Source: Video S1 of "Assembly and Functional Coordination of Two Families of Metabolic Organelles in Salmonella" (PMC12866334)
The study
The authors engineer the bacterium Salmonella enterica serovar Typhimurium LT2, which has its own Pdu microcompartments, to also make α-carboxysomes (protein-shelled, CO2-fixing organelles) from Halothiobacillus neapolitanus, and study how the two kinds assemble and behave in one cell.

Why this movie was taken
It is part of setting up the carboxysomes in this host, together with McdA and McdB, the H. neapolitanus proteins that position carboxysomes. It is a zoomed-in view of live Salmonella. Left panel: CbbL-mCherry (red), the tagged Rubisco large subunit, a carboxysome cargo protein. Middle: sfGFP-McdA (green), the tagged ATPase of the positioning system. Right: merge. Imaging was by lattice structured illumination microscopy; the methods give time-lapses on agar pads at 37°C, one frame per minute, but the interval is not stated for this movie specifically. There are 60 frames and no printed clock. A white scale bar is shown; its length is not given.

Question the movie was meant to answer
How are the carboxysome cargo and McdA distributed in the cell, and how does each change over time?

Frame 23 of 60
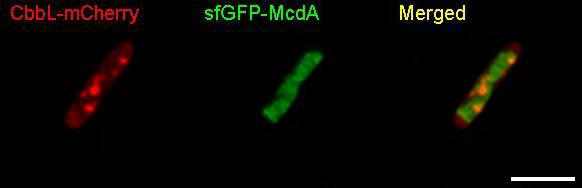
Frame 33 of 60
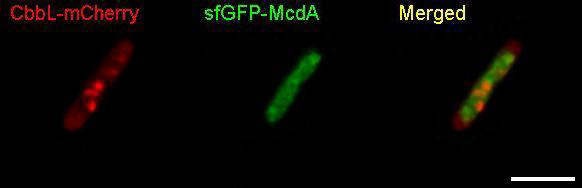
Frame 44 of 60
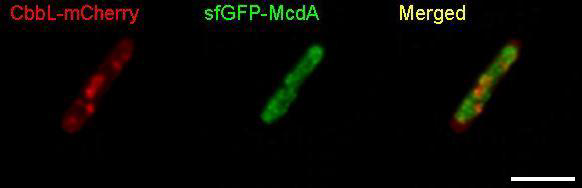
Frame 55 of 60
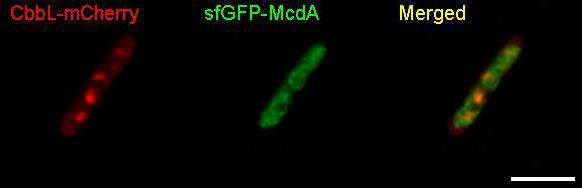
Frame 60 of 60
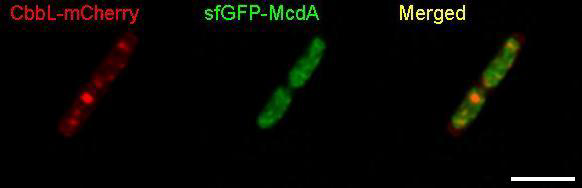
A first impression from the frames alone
The central cargo mass divides before McdA does, and the McdA gap opens between the two cargo parts. Frames: one elongated CbbL mass (about 41-44) resolves into two foci by 48-51. The first sharp McdA thinning between them appears around 53-55 and becomes a clear gap by 58-60. The bright focus then lies on one side of the gap and the dimmer, band-like CbbL on the other. Inference: cargo may be carried on chromosome arms that are already separating, so cluster opening could be an early sign of segregation before the McdA outline shows it. Alternatively, a cargo mass carrying McdB could help weaken McdA there, or the shared location could be chance. The order of events in a single cell suggests a link without establishing cause.

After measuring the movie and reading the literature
Carboxysome cargo parts before the McdA gap opens
In the one Salmonella cell filmed, two mid-cell clusters of engineered carboxysome cargo drift apart about ten frames before a gap opens between them in the positioning protein McdA, but three other cargo openings in the same cell were not followed by such a gap, so the order does not show a link.

The tests this claim most needs cannot be run: there is no DNA or McdB label, no mutant, and only one cell with one McdA gap. The one control I could run came out against a predictive link. Of four clear cargo openings in this cell, one was followed directly by a lasting McdA gap.

The order of events is seen. After straightening each frame, the upper two central foci sit about 10 px apart in frames 28-43 and reach 21-23 px by 54-58, while the cell grows about 6% from 44 to 58. The change begins near frame 42 (40.5-43.5). McdA at the future gap stays near bulk until 54, then falls to 0.59 at frame 55 and 0.32 at 60. The gap lies near mid-cell, between the foci.

Two details of the first reading fail. The mass first divides much earlier: it is single to about 25, the same pair at 29-37, blurred at 38-44, then reopened. And the thinning at 51-53 lies under the bright focus, 9 px from the final gap, no deeper than a passing dip at frame 18.

Other cargo pairs widened by 15 and 19 px without a lasting cleft between them. These lay off mid-cell, so they argue against cargo making gaps locally more than against a chromosome-linked event at mid-cell. The earlier, reversible opening of the central pair argues against the latter.

The simplest reading is cargo spreading under McdAB, and a normal mid-cell division of the region McdA coats. McdA avoids the poles and ends as two lobes, consistent with a DNA coat, but that and any cause are inference. Some measurements cut the other way: the late separation is sustained, involves a third focus, and is centred within about 2 px of the gap; McdA was slightly low at cargo in 50-54, though usually about 1.1 times the rest. A link is therefore not excluded.

The paper reports McdA oscillation and local carboxysome mobility, not this sequence; all its figures were viewed, but the image of Fig. S3 could not be opened. Oscillation is not evident in this cell. Video S2 lacks McdA.

The nearest work I opened shows H. neapolitanus McdAB either keeping carboxysomes in a mid-cell cluster or partitioning them over the nucleoid. Plasmids shared between nucleoid lobes and Pom cluster fission are relatives. What remains new is one cell's timing, which is of little weight until a DNA-labelled population is filmed.

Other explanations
1. Cargo rides on separating chromosome halves, so opening is an early reporter. For: lag of about 10-13 frames, gap close to the pair's midpoint, all three central foci involved. Against: the first opening reclosed; only 1 of 4 openings was followed directly by a gap. Caveat: two of those openings were off mid-cell, where no division cleft would be expected, so they test a general local effect more than this rival. About 20%.
2. Cargo with McdB locally weakens McdA and makes the gap. For: green at the brightest cargo is 0.89-0.99 of the rest in frames 50-54, and the 51-53 dip is under the focus. Against: usually about 1.1; the final gap opens 9 px away at a site already losing cargo (red 1.4 to 0.6 of median, frames 46-59); openings elsewhere made no lasting gap. McdB was not imaged. About 5%.
3. Pure coincidence with no McdAB role: the gap must lie between some two foci and mid-cell foci were there from the start. Not separable from the best explanation without mutants; about 8%.
4. Imaging artefact: reconstruction mottle makes transient dips to 0.62, but the final gap persists and deepens for six frames. About 2%.

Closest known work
Nearest: PMC12204374 (opened in passages), H. neapolitanus McdAB: carboxysomes are dynamic and distributed across the nucleoid during growth and division; weak McdA-McdB binding keeps one cluster at mid-cell, stronger binding partitions it, and clustering can be transient. Same proteins and behaviour; different host. What is left as new: one cell's timing of cargo opening against an McdA gap.
PMC11067062 (opened in passages): F-plasmid ParA with labelled nucleoid in E. coli; plasmids shared between lobes of a constricting nucleoid, bound ParA reduced at the constriction in the model. Different cargo.
PMC7993993 (opened in passages): PomX/Y/Z cluster fission in about 80% of divisions; chromosome segregation alone is not sufficient.
PMC6328274 (opened in passages): McdAB gradients on the nucleoid position beta-carboxysomes.
PMC12506020 (opened in passages): nucleoid compaction affects carboxysome localisation.
PMC3868542 (abstract in search only): ATP hydrolysis in plasmid partition.

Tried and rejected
Growth as the cause of spacing: rejected (spacing about doubled, length +6%). Red bleed: rejected at the pole. Duplicate frames: none. 51-53 thinning as the gap: rejected by position and by frame 18. Cargo opening as a general predictor of an McdA gap: came out against, 1 of 4. Red-green correlation along the cell: mean 0.14, SD 0.28, mirrored 0.01, so no steady exclusion and only weak overlap. Pole-to-pole McdA switching: not seen. Cell constriction from red width: too weak to call. Video S2 repeat: no McdA channel. Not run because impossible here: DNA label, McdB label, mutants, population.

